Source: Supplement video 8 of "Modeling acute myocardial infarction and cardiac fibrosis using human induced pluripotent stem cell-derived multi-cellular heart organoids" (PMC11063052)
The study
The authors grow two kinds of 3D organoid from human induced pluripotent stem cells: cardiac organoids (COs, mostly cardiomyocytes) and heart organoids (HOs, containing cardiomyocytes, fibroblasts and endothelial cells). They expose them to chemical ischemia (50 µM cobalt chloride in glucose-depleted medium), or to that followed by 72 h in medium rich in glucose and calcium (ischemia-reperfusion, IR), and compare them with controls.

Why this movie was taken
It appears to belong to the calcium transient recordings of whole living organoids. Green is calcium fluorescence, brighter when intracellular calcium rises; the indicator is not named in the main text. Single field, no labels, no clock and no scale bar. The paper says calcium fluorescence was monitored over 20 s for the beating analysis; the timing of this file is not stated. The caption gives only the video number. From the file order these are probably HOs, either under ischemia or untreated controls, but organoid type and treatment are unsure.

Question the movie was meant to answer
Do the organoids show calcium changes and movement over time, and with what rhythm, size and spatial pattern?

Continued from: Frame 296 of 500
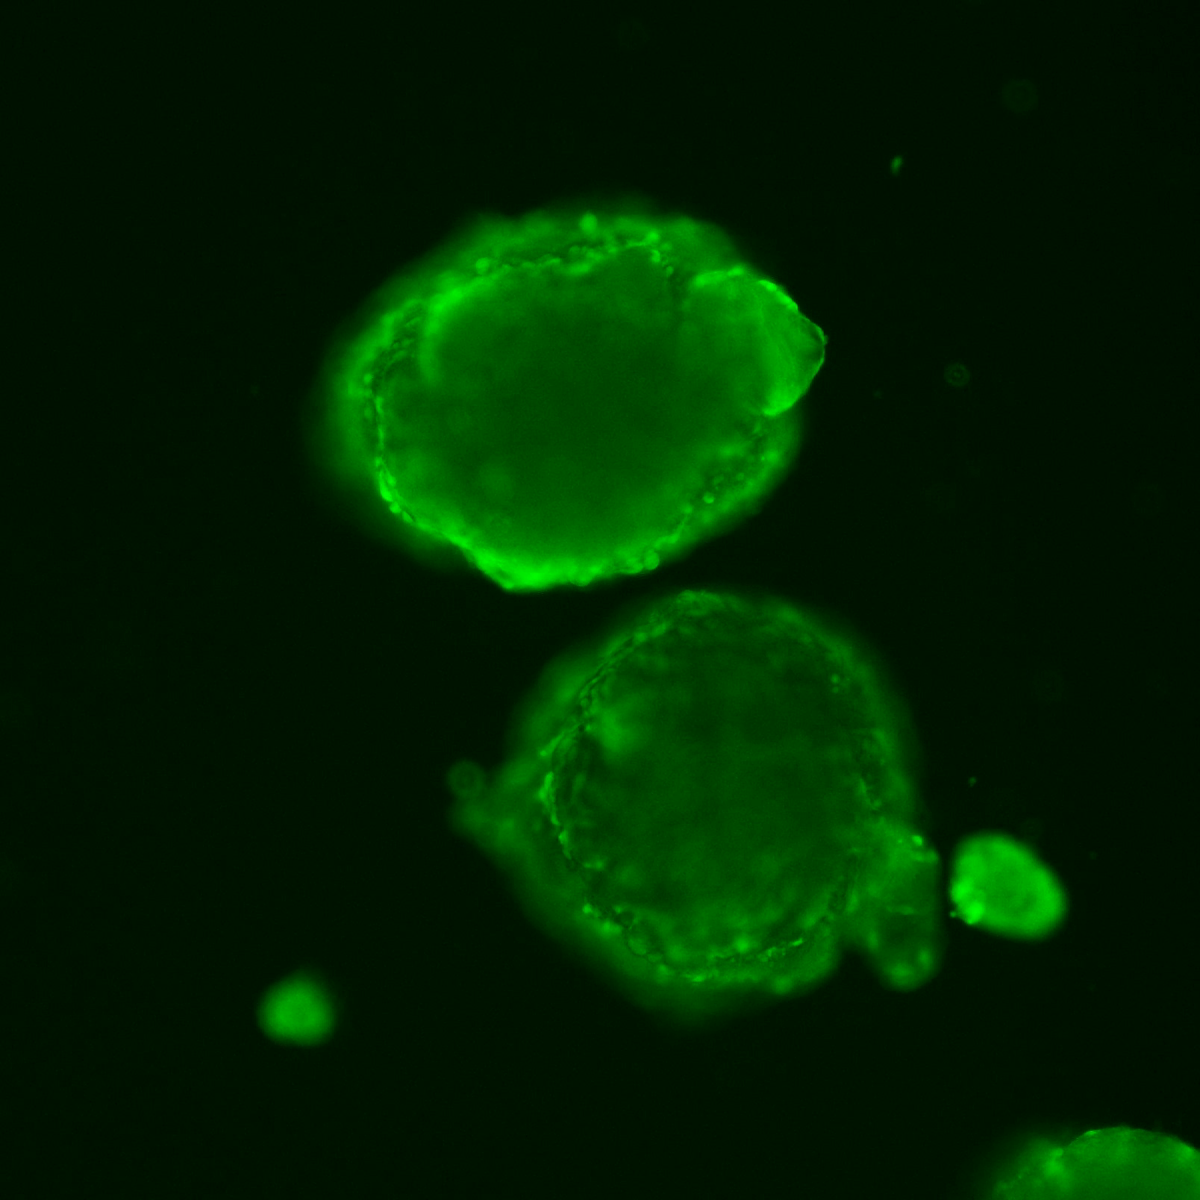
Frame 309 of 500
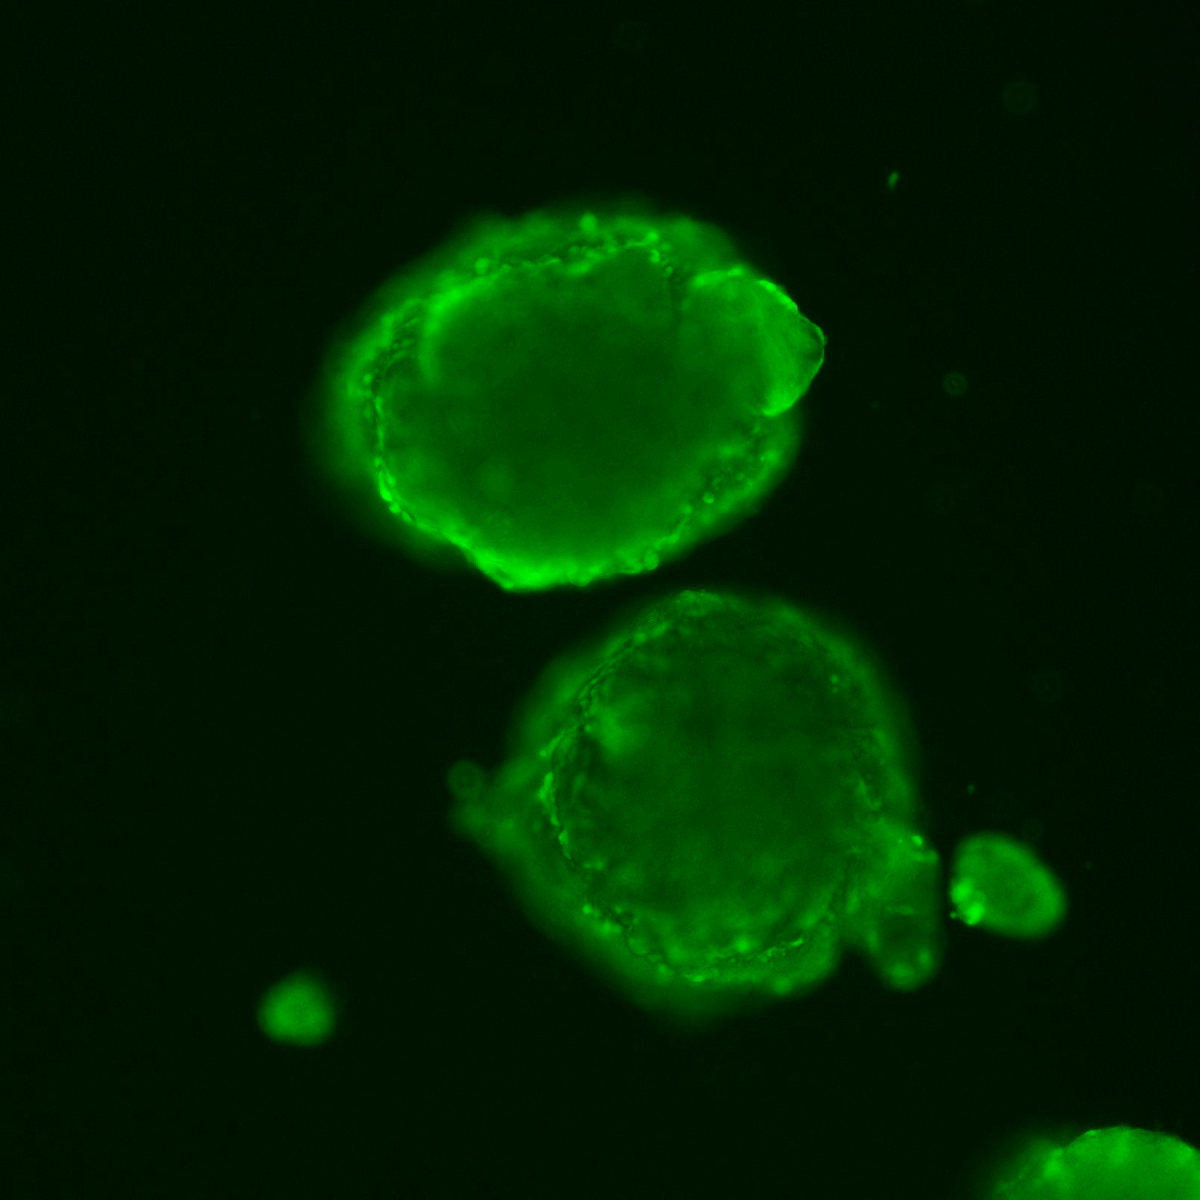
The partly visible organoid is the first of the large tissues to fire in this round: it rests through frame 307 and has risen almost halfway to its usual peak by 308-309. The round organoid brightens only faintly by 309 and is probably just starting. The partly visible tissue followed the round one for many beats and now leads it, so the round organoid is not driving it; their periods are merely close. The oval organoid stays at rest, well short of its usual 35 frames since its last beat.

The free aggregate ends its long transient meanwhile. Its calcium is still high in the image held from 296, partly down by 307 and lower again by 309, when its edge granules stand out against the dimmed tissue. Calcium stayed raised well after the round organoid had cleared its own, which again fits a prolonged action potential, ended by repolarisation and removal by SERCA and the exchanger.

The smallest aggregate is raised at 296 and 307, then dimmer at 309, compatible with another beat of its faster rhythm. The round body lies at its resting angle and the flank bud shows neither a transient nor movement while it is quiet, as passive pulling predicts.

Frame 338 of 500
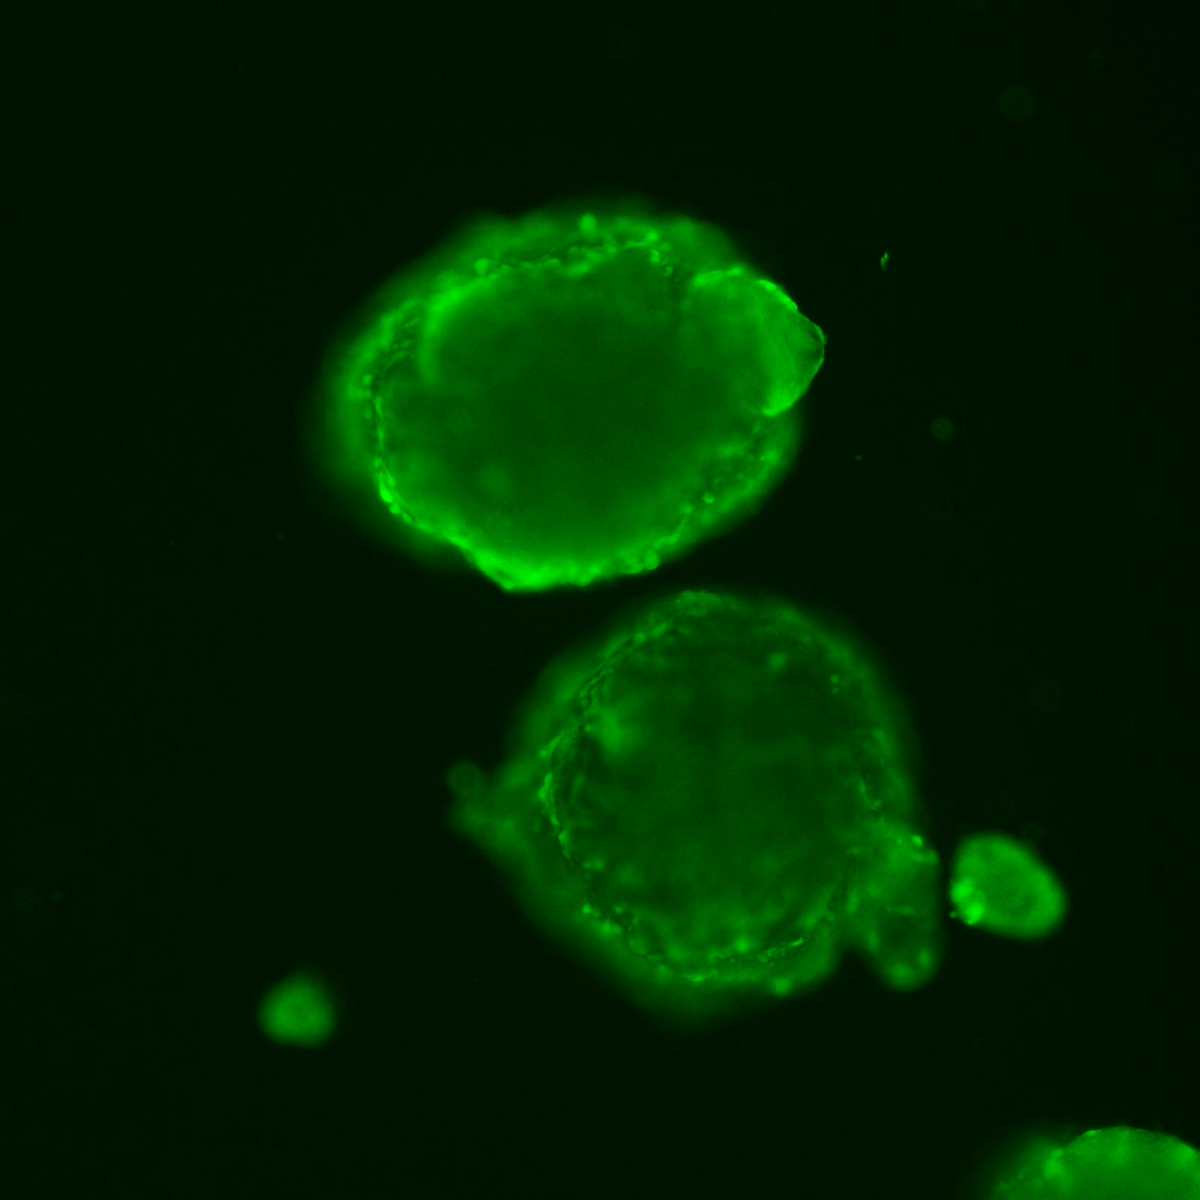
The round, partly visible and oval organoids all fire again, in that close succession with the round and partly visible tissues first. The round organoid is lit by 311, while the oval one is still resting at 312 and bright from 313. The oval organoid has thus gone from leading the round one to trailing it, as its longer period of about 35 frames against 30 predicts. A dark gap separates them and the order keeps shifting, so the near-coincidence is passing overlap rather than coupling.

Clearance still differs: the round organoid is near baseline by about 325-328, while the oval one is still raised at 323 and settles by about 335. The free aggregate rests at 314, rises by 319, stays high until about 333 and is falling at 338, repeating its delayed, prolonged transient. The smallest aggregate brightens again near 319 and 333, keeping its faster rhythm. By 337 the partly visible organoid is already rising again while the round one rests. The round body turned by about 2° with its beat and has swung back.

A small spot inside the round organoid's rim brightens in place from about 321 and is brightest near 332-338, while surrounding cardiomyocytes rest. It is probably a cell or small cluster with its own slow calcium rise, independent of the beat, though a particle coming into focus is possible.

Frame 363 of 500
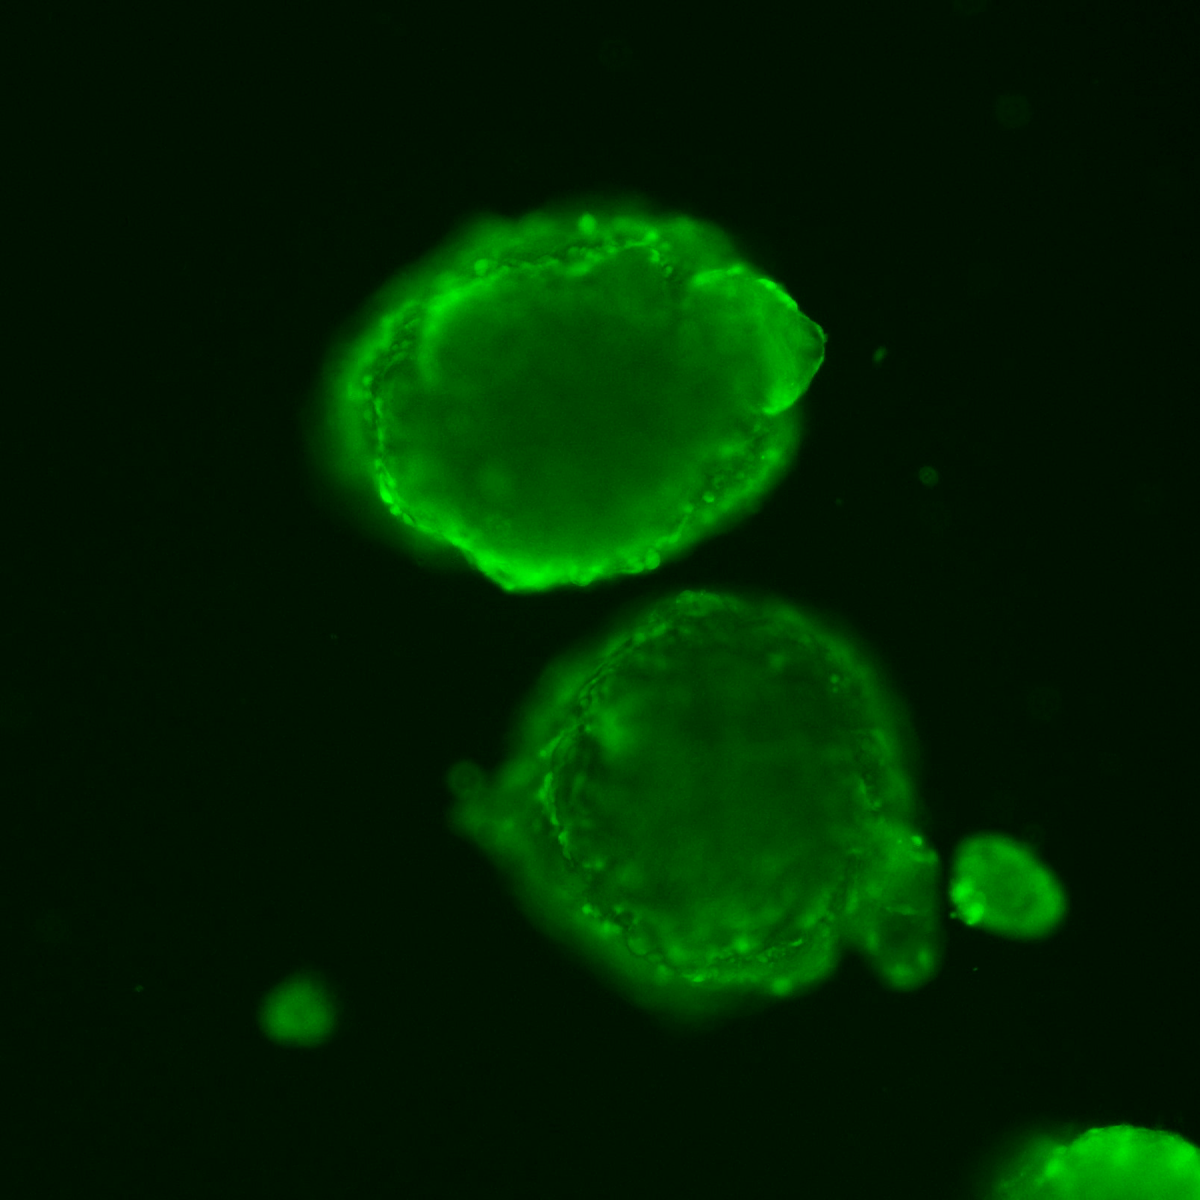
The round and oval organoids fall out of step again, continuing the steady slip between their two pacemakers. The round tissue is lit across rim and centre by frame 342, about 30 frames after its last beat, and is at baseline in the image held from 353. The oval one rests through 346, is bright by the image held from 348, and is still raised in the next, keeping its slower decay at its usual spacing of about 35 frames. The round body turns by about 2° with its beat and is back by the same image.

From 348 the recording refreshes only every several frames, so single beats are sampled by one or two images. The partly visible organoid fires just ahead of the round one near 338-340, is at rest in the image held from 353 and is bright again at 363. Because images are now that sparse, this can be its next regular beat, again ahead of its still-resting round neighbour.

The free aggregate is rising at 348, high in the next image and dimmer at 363. The gaps between images are too wide to say that this transient is any shorter.

The small spot inside the round organoid is dimmer but still stands out at 363, having risen and begun to fade without moving. That favours a slow calcium signal in a cell or cluster over attached debris.

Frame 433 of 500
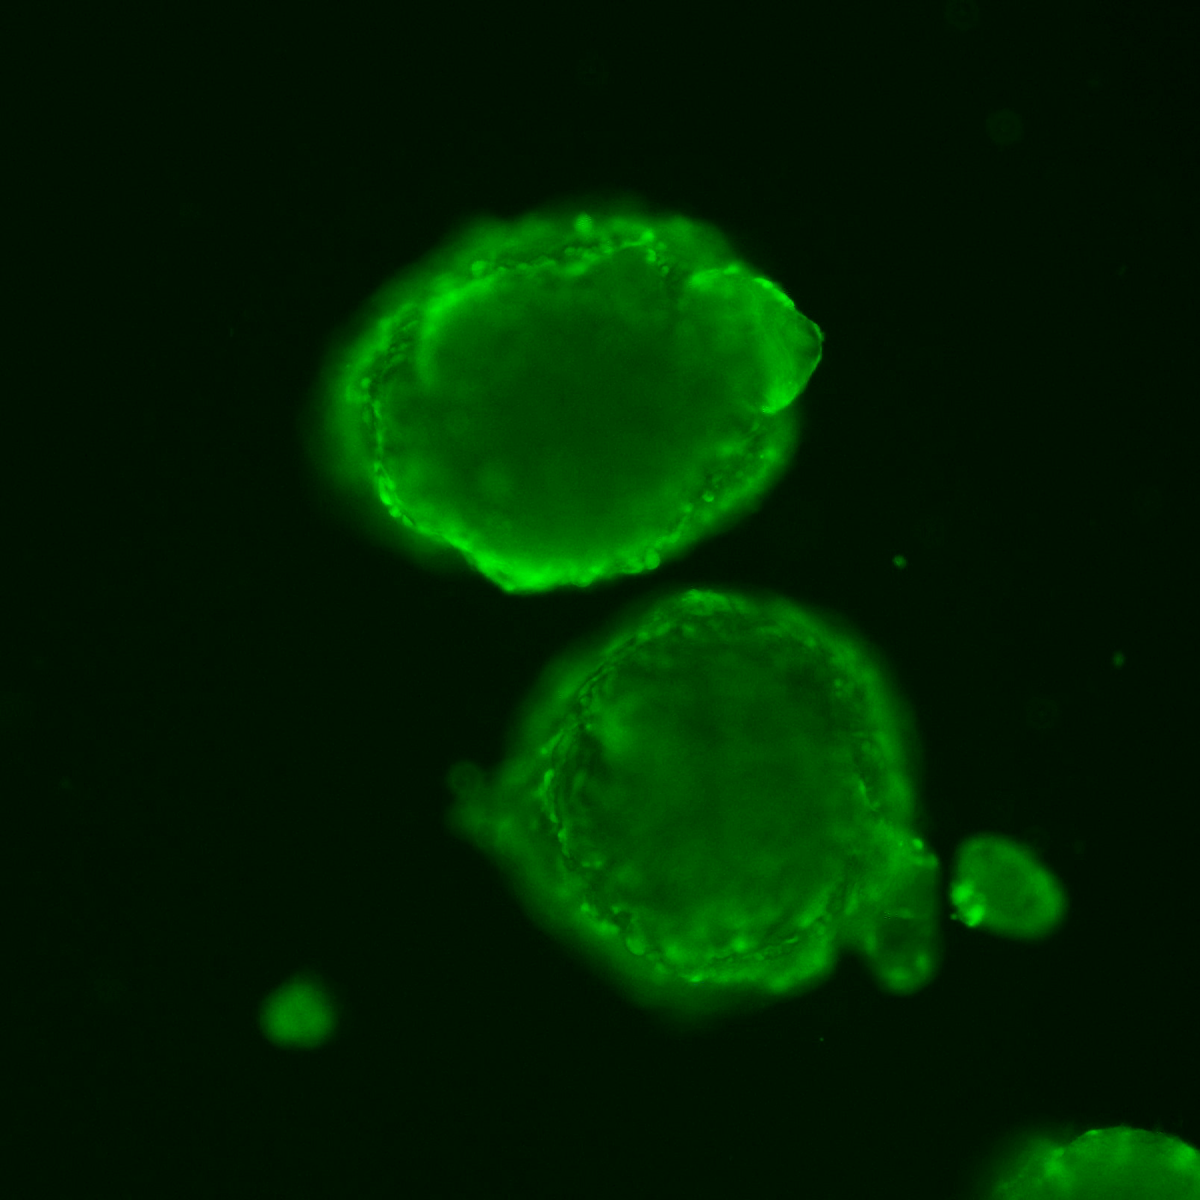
The organoids are still cycling calcium late in the recording. The recording now shows a new image only about every ten frames, with one held from 410 to 432, so it samples the beats rather than following them. The round tissue is raised in the images at 373, 393, 403 and 410 and low at 380 and 433. These states fit its unchanged rhythm of roughly 28-30 frames if each held image belongs near the end of its hold, so there is no need for extra beats. Both large organoids are raised in the image at 410, the oval one after a low image at 403 and the round one after a partly cleared one, but speed and order cannot be read from these steps.

The partly visible organoid is also bright at 410 and dim at 433. The free aggregate is high at 380 and low or only slightly raised in the other images, consistent with its own timing.

The resting signal has sunk slowly since the start, and the transients have shrunk in proportion. That suggests fading indicator rather than weaker calcium release, and nothing suggests calcium overload. The round body still turns by about 2° in its active images and lies back in its resting ones, so contraction persists. Its flank bud still does not fire.

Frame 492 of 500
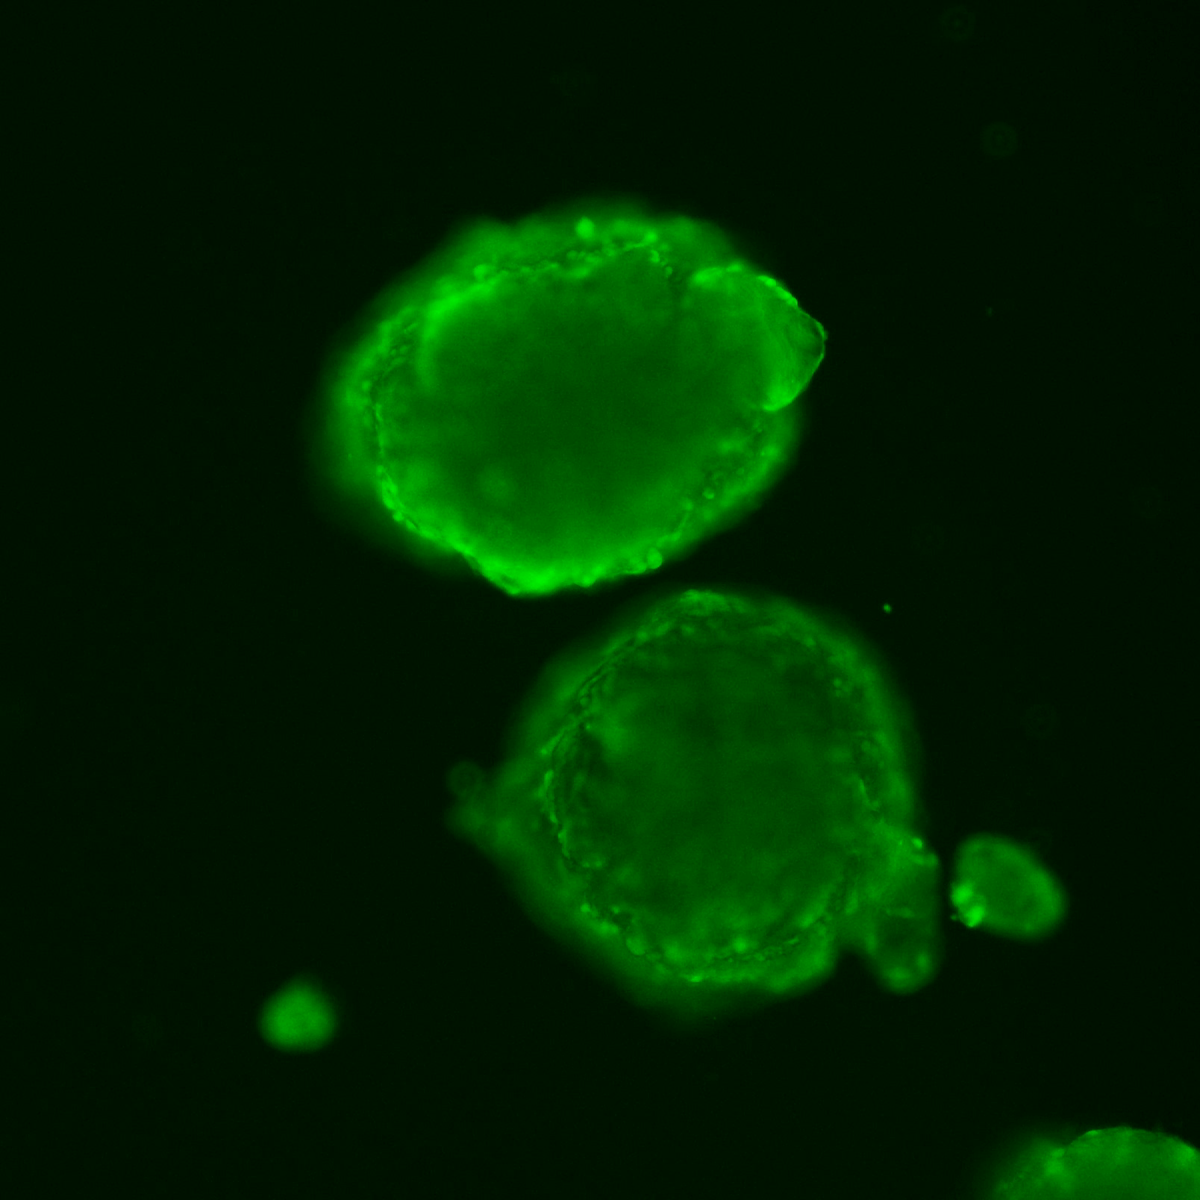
The organoids are still beating near the end of the recording, and the free aggregate again keeps its own time. It is high in the image held from 440, low from 460 and high again from 468, while the round and oval tissues rest, and is mostly cleared in the image from 478, when both large organoids are lit. Its two beats here are about 30 frames apart, close to its earlier spacing, so its pacemaker has stayed regular.

The round organoid is bright across rim and centre at 453 and in the image held from 478, strongest toward the free aggregate, and has lost most of its calcium by 491-492. The oval one remains partly raised then, repeating its slower clearance, whether through slower calcium removal or longer action potentials. The smallest aggregate is brighter at 462 and again at 492, compatible with its faster rhythm, though the sampling is too sparse to measure it.

The round body is turned by nearly 2° in the images at 453-460 and 478 and lies back at 440 and 468, so calcium release still drives contraction. The flank bud stays dim and simply follows. This alone cannot distinguish ischemia from control.

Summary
The organoids are spontaneously active tissues whose cardiomyocytes cycle calcium and contract throughout. Each rise probably begins with an action potential and sarcoplasmic reticulum release, while SERCA and the sodium-calcium exchanger clear calcium afterwards. Every tissue keeps its own steady rhythm: about 30 frames in the round and partly visible organoids, 35 in the oval one, 32 in the free aggregate and 14-15 in the smallest. The round organoid lights across rim and centre together, within the time resolution, consistent with gap-junction coupling inside it.

Between tissues the order of firing slips steadily. The oval organoid leads the round one near frame 70, trails it by about 15 frames near 175, and coincides with it again near 280. This fits separate regular pacemakers without coupling. The partly visible organoid first follows the round one and later leads it.

The file repeats images: a new one arrives every two or three frames early on, and only about every ten after 348. Apparent irregular or extra late beats come from these gaps; the late images fit much the same rhythms, perhaps slightly shorter.

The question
Largely yes. Calcium changes are clear and rhythmic: compare the round organoid at rest at frames 122 and 296 with the raised state at 199. If 500 frames span 20 s, which is unconfirmed, the round organoid beats near 50 per minute, the oval near 43 and the smallest near 104. At half height the transient lasts about 11 frames in the round organoid, 15 in the oval and 18 in the free aggregate.

Relative to background-corrected rest, calcium signal rises by about 80% in the round organoid, 30% in the oval and 85% in the free aggregate at first. These are uncalibrated. In the round and oval organoids rest and amplitude fall together by roughly a sixth by frame 340, suggesting fading dye rather than run-down. The pattern is whole-tissue flashes, strongest on the round organoid's rim toward the free aggregate, with a silent flank bud.

Movement is small but beats with calcium. The round body turns in place by about 2°, starting a few frames after calcium rises and returning as it falls. The oval organoid and the partly visible one also shift with each beat. The free aggregate moves far less despite its large transient. Treatment and organoid type cannot be inferred.

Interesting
1. The free aggregate holds calcium high longest. It may have long action potentials, since action potential and calcium transient durations correlate in iPSC cardiomyocytes (PMC6078349). The long transient is reliable, its cause uncertain; the plateau slopes, which makes indicator saturation a weaker explanation, and its sharpest-looking ends (208-209, 242-243) fall on skipped frames. Voltage dye with calcium imaging, and L-type or hERG channel blockers, would test it.

2. The round organoid turns rather than visibly shrinking, and its flank bud rides along without firing. Uneven shortening or partial attachment to the dish could cause the turn. I am confident of the turn and of the bud's silence, less so of why. Side-view imaging, troponin T, vimentin, CD31 and connexin-43 staining, and local pacing would help.

3. Near neighbours slip past each other without entraining. Heart cells that make contact can synchronise within about 90 minutes (PMC517946), so these tissues probably lack conducting contact. Letting them touch and fuse, with evenly timed imaging, would show whether one pacemaker takes over.

